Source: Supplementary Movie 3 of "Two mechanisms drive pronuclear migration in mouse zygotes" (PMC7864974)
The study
The authors inject mRNAs into mouse eggs, fertilize them in vitro, and film the live zygotes to test how the male and female pronuclei, which enclose the paternal and maternal chromosomes, change position before the first division.

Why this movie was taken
It tests whether Rab11a, a protein on cytoplasmic vesicles, matters for pronuclear movement. Top: control zygote expressing SNAP-Rab11a. Bottom: zygote expressing SNAP-Rab11a-S25N, a dominant-negative variant. Magenta is H2B-mCherry (DNA); white is MyrGFP (cell surface). DNA is present in the male and female genomes and in the second polar body, which holds excess maternal DNA; none is labelled in the frames. In the matching figure, DNA is a projection of the whole cell and the surface is one equatorial section. Frames are about 15 min apart; the clock runs from -0.25 h to 12.25 h, with 0 h at pronuclear formation. The top panel is blank by the last frame. Scale bar 10 µm.

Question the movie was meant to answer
How do the pronuclei move over time, and does this differ between the two zygotes?

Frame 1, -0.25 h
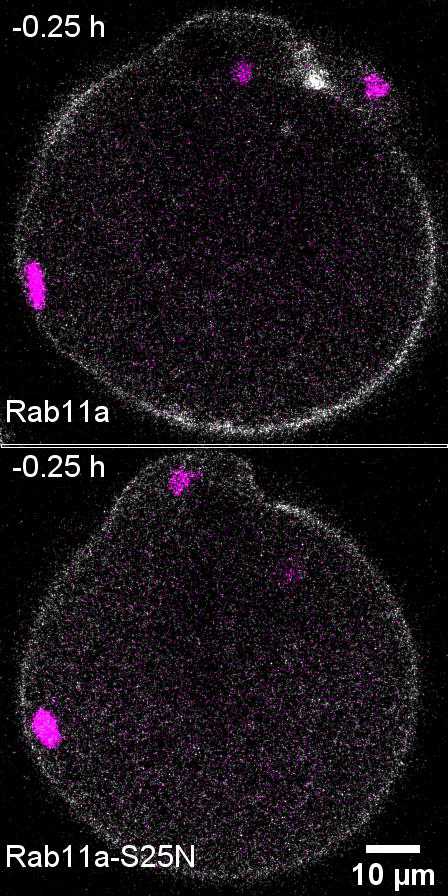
A mouse zygote must bring two genomes, packaged in separate pronuclei at the periphery, to the cell centre. There the first spindle can assemble around them and divide the large egg evenly. Mouse zygotes lack centrioles, so no sperm aster does this job; in other work, F-actin and microtubules have both been implicated. In mouse oocytes, Rab11a-positive vesicles carry actin nucleators and myosin Vb and organise a dynamic cytoplasmic actin network. S25N favours the inactive, GDP-bound state and should block Rab11a function, so this comparison asks whether those vesicles help move pronuclei.

Both zygotes are just short of pronuclear formation. Their H2B-mCherry-labelled chromatin is still compact, in three masses, and none has reached the centre. A large, bright mass lies beside the cortex in each cell. It is probably the sperm genome, which exchanges protamines for maternal histones and could load much H2B-mCherry. The two smaller, dimmer masses would then be the maternal set and its polar-body sister. However, MyrGFP outlines a surface bulge overlapping a small mass in each zygote, and a fertilization cone over sperm DNA would look similar. Because DNA is projected, depth is unknown; later behaviour should settle identities. The starting arrangements are broadly comparable, with no migration difference yet to judge.

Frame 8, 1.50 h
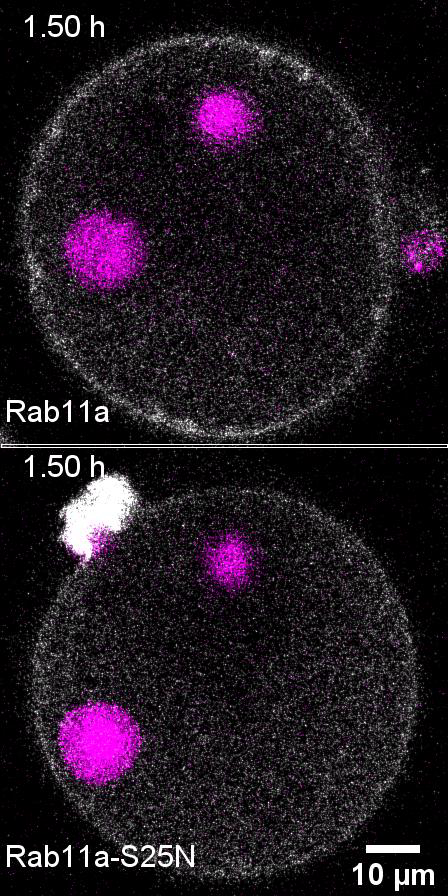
Both zygotes are building their pronuclei, and the male pronucleus has made a quick inward jump in the control. The pinching bulge in the Rab11a-S25N zygote shows that its DNA was the second polar body, not sperm under a cone. The control's bulge is resorbed by 0 h and its DNA becomes the maternal pronucleus, while the mass outside the cortex stays behind as the polar body. This supports the large mass as male.

Male chromatin decondenses into a sphere about 16 µm wide. Maternal chromatin passes through a lobed stage, probably as chromosome groups merge within an envelope, and rounds up slightly later with S25N.

In the control, a small cortical bump over male DNA flattens by about 0.25 h. The pronucleus then travels about 8 µm toward the centre in the next 15 min and afterwards only creeps, leaving a gap of about 8 µm from the cortex. The S25N male swells on nearly the same schedule but makes no such jump; its gap reaches only 2 to 3 µm, so swelling explains much of its centre's displacement and delayed maturation is a weak explanation. Cone flattening and Rab11a-dependent actin could supply the early push: in other recordings of this study, Rab11a gathers at the cortex behind the male, and a similar male jump occurs under nocodazole, which depolymerises microtubules. Movement in depth remains possible. Neither maternal pronucleus has centred.

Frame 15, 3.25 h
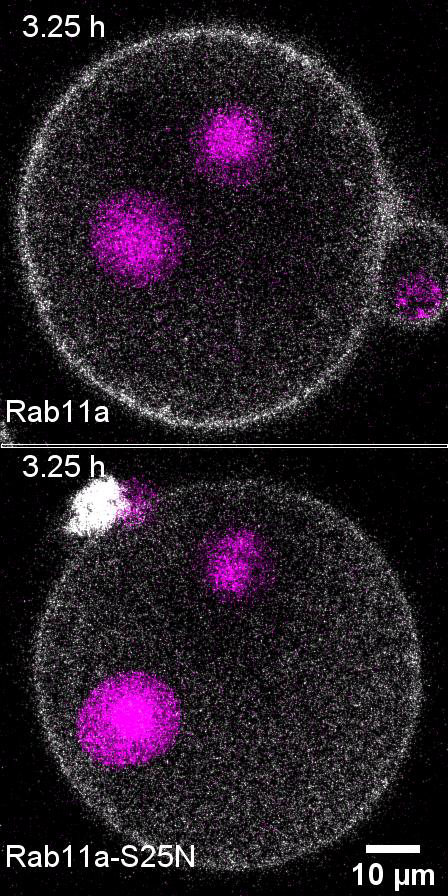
Both male pronuclei are now travelling inward more slowly than in the control's early jump, and both pronuclei in each zygote are still swelling. The control male advances about 6.5 µm toward the cell centre, mostly in a faster spell of about 5 µm per hour between 2.00 and 3.00 h; the S25N male gains about 5.5 µm at a steadier 3 µm per hour. The S25N male widens from about 16 to 19 µm, yet its gap from the cortex doubles to about 5.5 µm, so swelling alone cannot explain this movement. The mutant therefore still has a working transport mechanism, but its male remains farther out, about 20 versus 13 µm from the centre in projection, mainly because it missed the early inward push.

The maternal pronuclei differ more: the control one moves in by about 6 µm, mostly after 2.00 h, whereas the S25N one creeps only about 2 µm. The slow phase probably relies on forces needing less Rab11a, such as dynein pulling along microtubules. Weaker actin-based transport could hold back the mutant maternal pronucleus; it is also smaller (about 13 versus 15 µm wide), so slower maturation is possible, and movement in depth is unseen.

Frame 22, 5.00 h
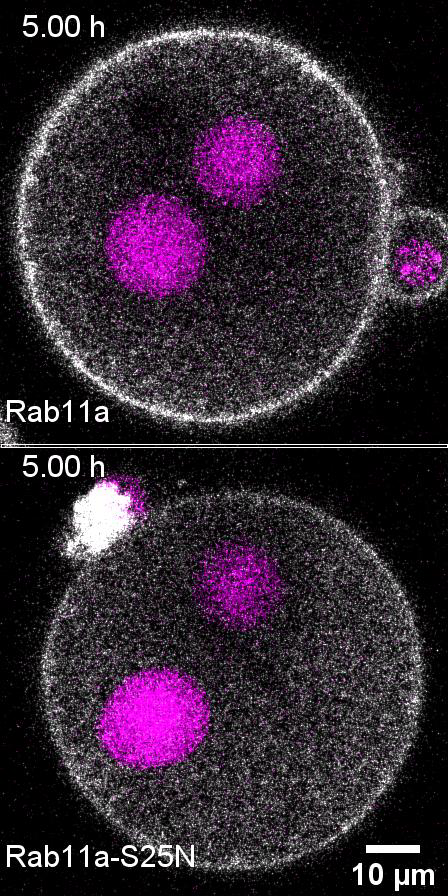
The slow inward transport continues in both zygotes, and the Rab11a-S25N maternal pronucleus has now picked up speed. That pronucleus moves in by about 3 µm, much like the other three (3 to 4 µm), at roughly 2 µm per hour with no sudden jump. Its earlier slowness was therefore a delay rather than a lasting block, and by now transport proceeds at a similar rate with or without S25N. This fits microtubule–dynein pulling, although neither is labelled here. In another recording of this study, the pronuclei of an S25N zygote treated with nocodazole remain about 20 µm from the centre for hours, so the movement left under S25N probably needs microtubules.

The mutant pronuclei still keep their deficit: in projection the males lie about 16 versus 10 µm from the cell centre, and the maternal pronuclei about 17 versus 13 µm. Converging and swelling together narrow the space between pronuclei to about 4 µm in the control and 11 µm with S25N.

Maternal H2B-mCherry spreads from a clumped core into a more even disc in both zygotes, probably as chromatin decondenses further. In the mutant, the faster inward movement accompanies this change, so slower maturation remains a possible cause of its late start.

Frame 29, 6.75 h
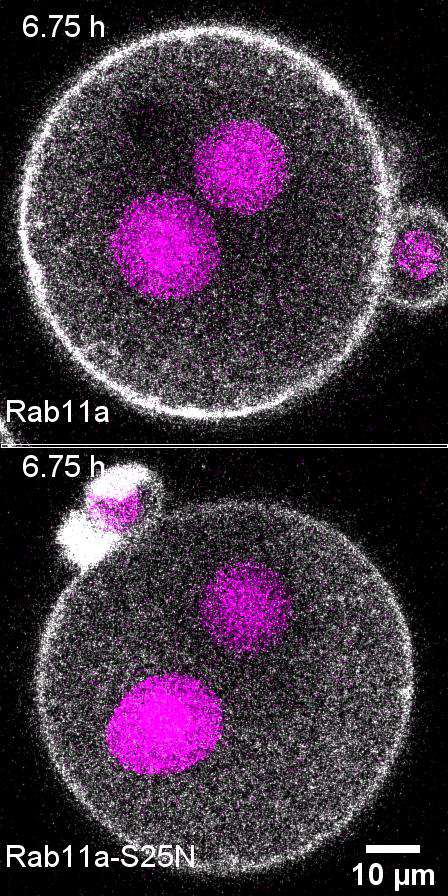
The control pronuclei have nearly met and their transport is slowing, while the Rab11a-S25N pronuclei keep moving and partly catch up. Each control pronucleus moves only about 1 to 1.5 µm closer to the centre. Continued swelling and slight convergence cut the space between them from about 4 to 1 µm in projection, with their midpoint about 3 µm from the cell centre. Probably each now obstructs the other, or the microtubule forces on the pair are approaching balance.

Both S25N pronuclei still have open cytoplasm ahead and advance gradually by about 3 µm, leaving roughly 8 µm between them. The mutant's deficit shrinks: males lie about 13 versus 8.5 µm from the centre, and maternal pronuclei about 15 versus 12 µm. This strengthens the view that S25N delays arrival but spares the slow mechanism.

The S25N polar body rearranges, exposing its DNA beside strongly MyrGFP-positive material, possibly from fragmentation; nothing links this to pronuclear transport.

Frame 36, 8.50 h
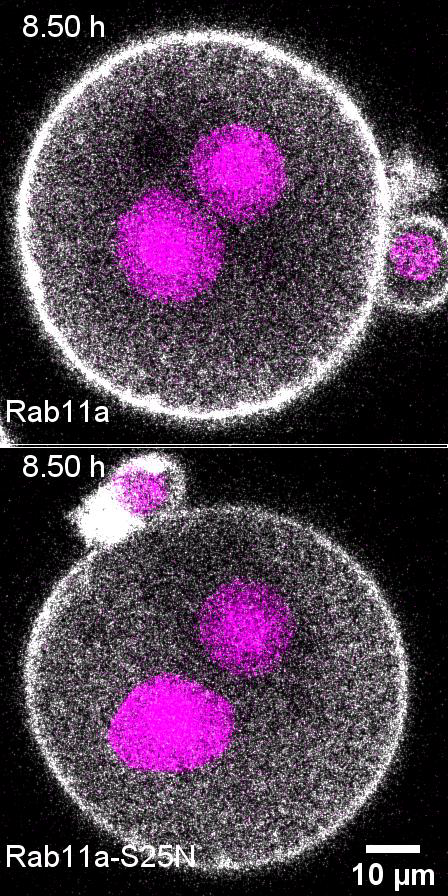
The control pronuclei have now come together while the Rab11a-S25N pair is still in transit, so the two zygotes differ mainly in timing. The control male edges about 1.5 µm inward and the maternal pronucleus barely shifts. Their outlines now touch in projection, although contact in depth is unproven. The pair's midpoint stays within about 3 µm of the cell centre, as expected if opposing forces roughly balance and each pronucleus blocks the other.

Both S25N pronuclei gain a further 2.5 to 3 µm at a steady pace, halving the space between them to about 4 µm. The mutant maternal pronucleus now lies about as far from the centre as its control counterpart (roughly 12 µm), while the male still lags (11 versus 7 µm). This supports a slow mechanism that tolerates S25N.

The mutant male also becomes more oval, about 23 by 18 µm, whereas the control male stays rounder. Uneven cytoskeletal pulling or a softer envelope could deform it; rotation of an already oval nucleus is another possibility.

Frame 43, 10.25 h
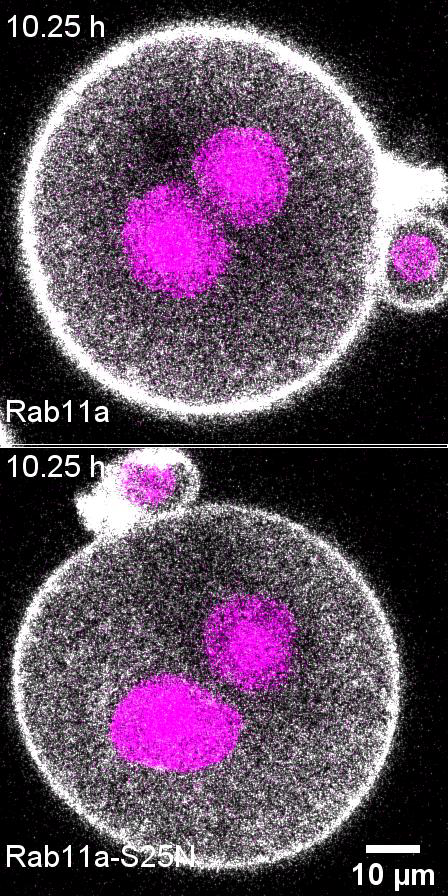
The Rab11a-S25N pronuclei are now almost together, with a gap of only 1 to 2 µm in projection, a stage the control reached at about 6.75 h. The mutant is therefore roughly 3.5 h late, but its convergence is not blocked. Its male moves in by about 2 µm and its maternal pronucleus by about 1 µm, slower than before. The control pair also slowed as its gap closed, which fits mutual obstruction or inward forces nearing balance.

The control pronuclei creep about 1.5 µm closer and now overlap in projection, so they are probably pressed together, unless they lie at different depths. The pair stays close to the cell centre.

The S25N male remains oval and perhaps lengthens slightly, to about 25 by 18 µm, so its deformation is lasting; the cause is unresolved. Neither zygote shows individual chromosomes or a spindle-like arrangement, so both seem to be still in interphase.

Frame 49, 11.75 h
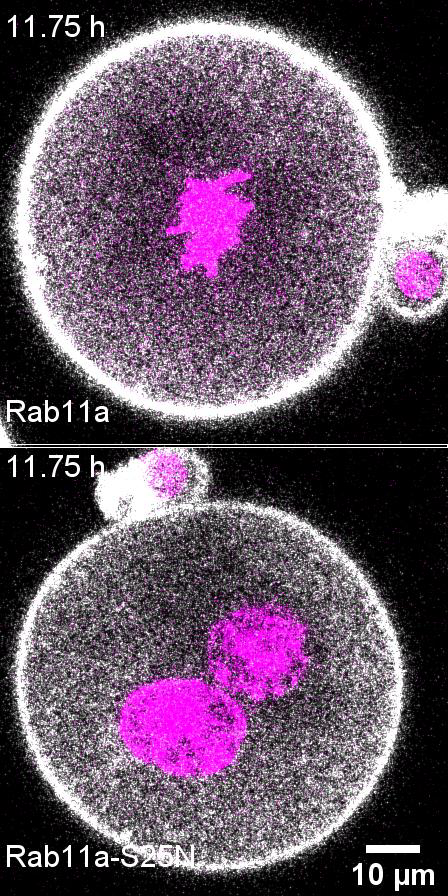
The control zygote has entered mitosis and gathered both parental genomes at its centre, while the Rab11a-S25N zygote is only now preparing to. Control chromatin turns patchy by 11.00 h, then condenses into separate clumps without round outlines by 11.25 h. H2B-mCherry rises in the cytoplasm around then, as expected if envelope breakdown releases its unbound pool. The genomes compact into two neighbouring masses, then join in projection into one with protruding chromosome arms, about 1 µm from the cell centre. This final gathering takes under an hour, far faster than pronuclear transport, and is probably driven by spindle microtubules. In other work, mouse parental genomes initially assemble separate spindles.

The S25N pronuclei now touch, their midpoint about 2 µm from the centre, and remain intact. Their chromatin becomes patchy at 11.75 h, about 0.75 h after the control's. That lag is much shorter than the roughly 3.5 h delay in convergence, so a generally slow cell cycle probably cannot explain the whole migration defect.

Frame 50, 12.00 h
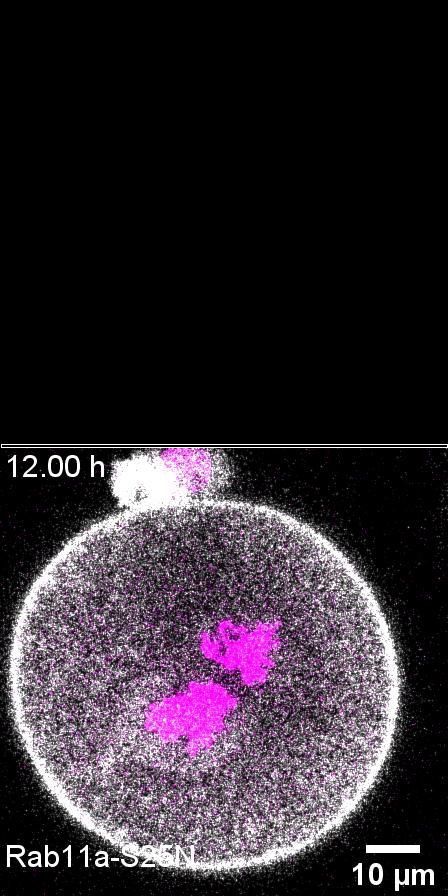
The Rab11a-S25N zygote has now entered mitosis, so its late-converging pronuclei still deliver both genomes close to the cell centre in time. Within one 15 min interval, the round pronuclear outlines give way to two ragged chromosome masses. H2B-mCherry also rises in the cytoplasm, as expected if both envelopes broke down and released unbound histone. The control reached a similar stage at about 11.25 h, so the mutant remains about 0.75 h behind.

Each genome shrinks to about 15 µm across, and their centres draw closer, from about 20 to 15 µm in projection. The masses stay distinct, with their midpoint still about 2 µm from the cell centre. Condensation toward the facing sides could explain this approach; newly assembling spindle microtubules probably contribute, but are unlabelled.

The polar-body DNA stays rounded, so mitotic entry appears confined to the zygote. The control recording has ended, allowing no further comparison.

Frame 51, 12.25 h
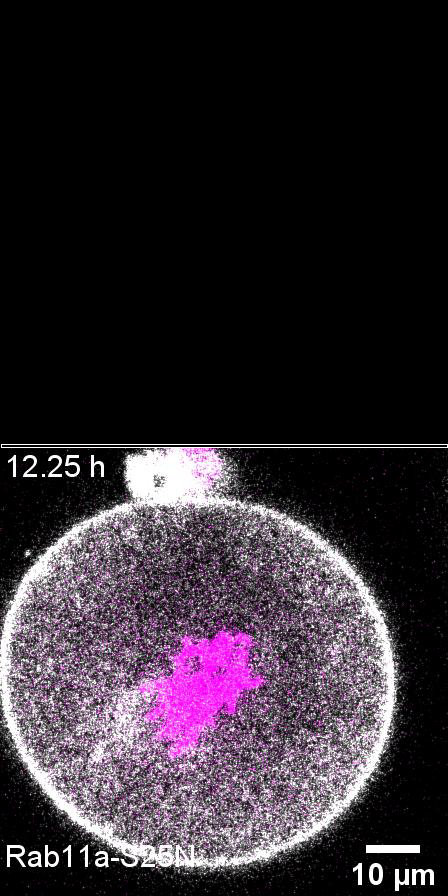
The Rab11a-S25N zygote has now gathered both parental genomes at its centre, matching the control's end point despite its slow migration. The two chromosome masses, about 15 µm apart at 12.00 h, have joined in projection into one ragged mass about 26 by 14 µm, with arms protruding and its middle within about 2 µm of the cell centre. Closing that space within one 15 min interval is far faster than pronuclear transport, so spindle microtubules probably do this work, as suggested for the control, and the step evidently tolerates S25N. The parental sets may still be separate in depth, and no aligned plate or anaphase is visible.

MyrGFP-positive material concentrates in the cytoplasm beside the mass, possibly membranes collecting near a forming spindle pole.

Overall, this pair supports Rab11a mainly aiding early inward movement, while a slower mechanism completes centring. The movie ends before division, and with one zygote per condition, natural variation remains possible.

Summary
The zygote brings two peripheral genomes to its centre so that its first division can be even. Two transport modes appear to do this: a quick early push of the male pronucleus, probably from Rab11a-dependent actin, and a slower pull, probably by dynein on microtubules, at about 2 to 4 µm per hour that fades as the pronuclei meet. Neither actin nor microtubules are labelled.

Both zygotes begin with compact chromatin near the periphery at -0.25 h, then build swelling pronuclei. The control male pronucleus jumps about 8 µm inward between 0.25 and 0.50 h, while the Rab11a-S25N male swells on a similar schedule but stays near the cortex. By 3.25 h both males move inward; the mutant maternal pronucleus creeps at first and picks up speed by 5.00 h. Control pronuclei nearly meet at 6.75 h and touch in projection at 8.50 h; mutant pronuclei nearly meet at 10.25 h and touch by 11.75 h. Control chromosomes condense at 11.25 h and are gathered centrally by 11.75 h. The mutant enters mitosis at 12.00 h and gathers its chromosomes by 12.25 h. No division is shown.

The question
The movie partly answers it. Pronuclei move inward in both zygotes, and the males show the clearest difference. From similar starts at -0.25 h (roughly 35 µm from the centre), the control male is about 13 µm away at 3.25 h and the S25N male about 20 µm. From 1.50 to 3.25 h the maternal pronucleus advances about 6 µm in the control but only 2 µm with S25N. At 8.50 h the control pair touches while a gap remains in the mutant; by 11.75 h the mutant pair touches too, roughly 3.5 h late in convergence. S25N is therefore associated with slower early movement, not a block. In another recording of this study, an S25N zygote also lacks the male jump, yet its pair meets in projection by 3.75 h because its maternal pronucleus starts nearer the centre. The missing jump thus recurs, but convergence time varies with starting position. In the same recording, S25N plus nocodazole leaves both pronuclei about 20 µm out, whereas nocodazole alone does not, so Rab11a and microtubules probably act in parallel. Few zygotes and projected depth prevent a firm causal conclusion.

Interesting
1. Mitotic entry lags by only about 0.75 h in the mutant, against roughly 3.5 h for convergence. The cell cycle may not wait for pronuclei to meet. Confidence is moderate for this pair. Test: delay migration by other means, such as mild dynein inhibition, and time envelope breakdown in many zygotes.

2. The S25N male pronucleus becomes lastingly oval, about 24 by 19 µm at 8.50 h, while the control stays rounder. Uneven pulling or a softer envelope could cause this. The shape is clear, but its link to S25N is uncertain: in the other recording, one S25N male ends nearly round, and another is oval despite nocodazole, so microtubule pulling may not be needed. Test: three-dimensional shape analysis with lamin and actin labels in many zygotes.

3. Mitotic genomes close their remaining separation within an hour in the control and about 15–30 min in the mutant. Spindle assembly may correct residual misplacement, making late arrival tolerable. The speed is clear; the mechanism is probable, since parental chromosomes fail to merge without microtubules in other mouse zygotes [PMC4725770]. Test: image microtubules and parent-specific chromosome labels, inhibit spindle motors at envelope breakdown, and follow division symmetry.

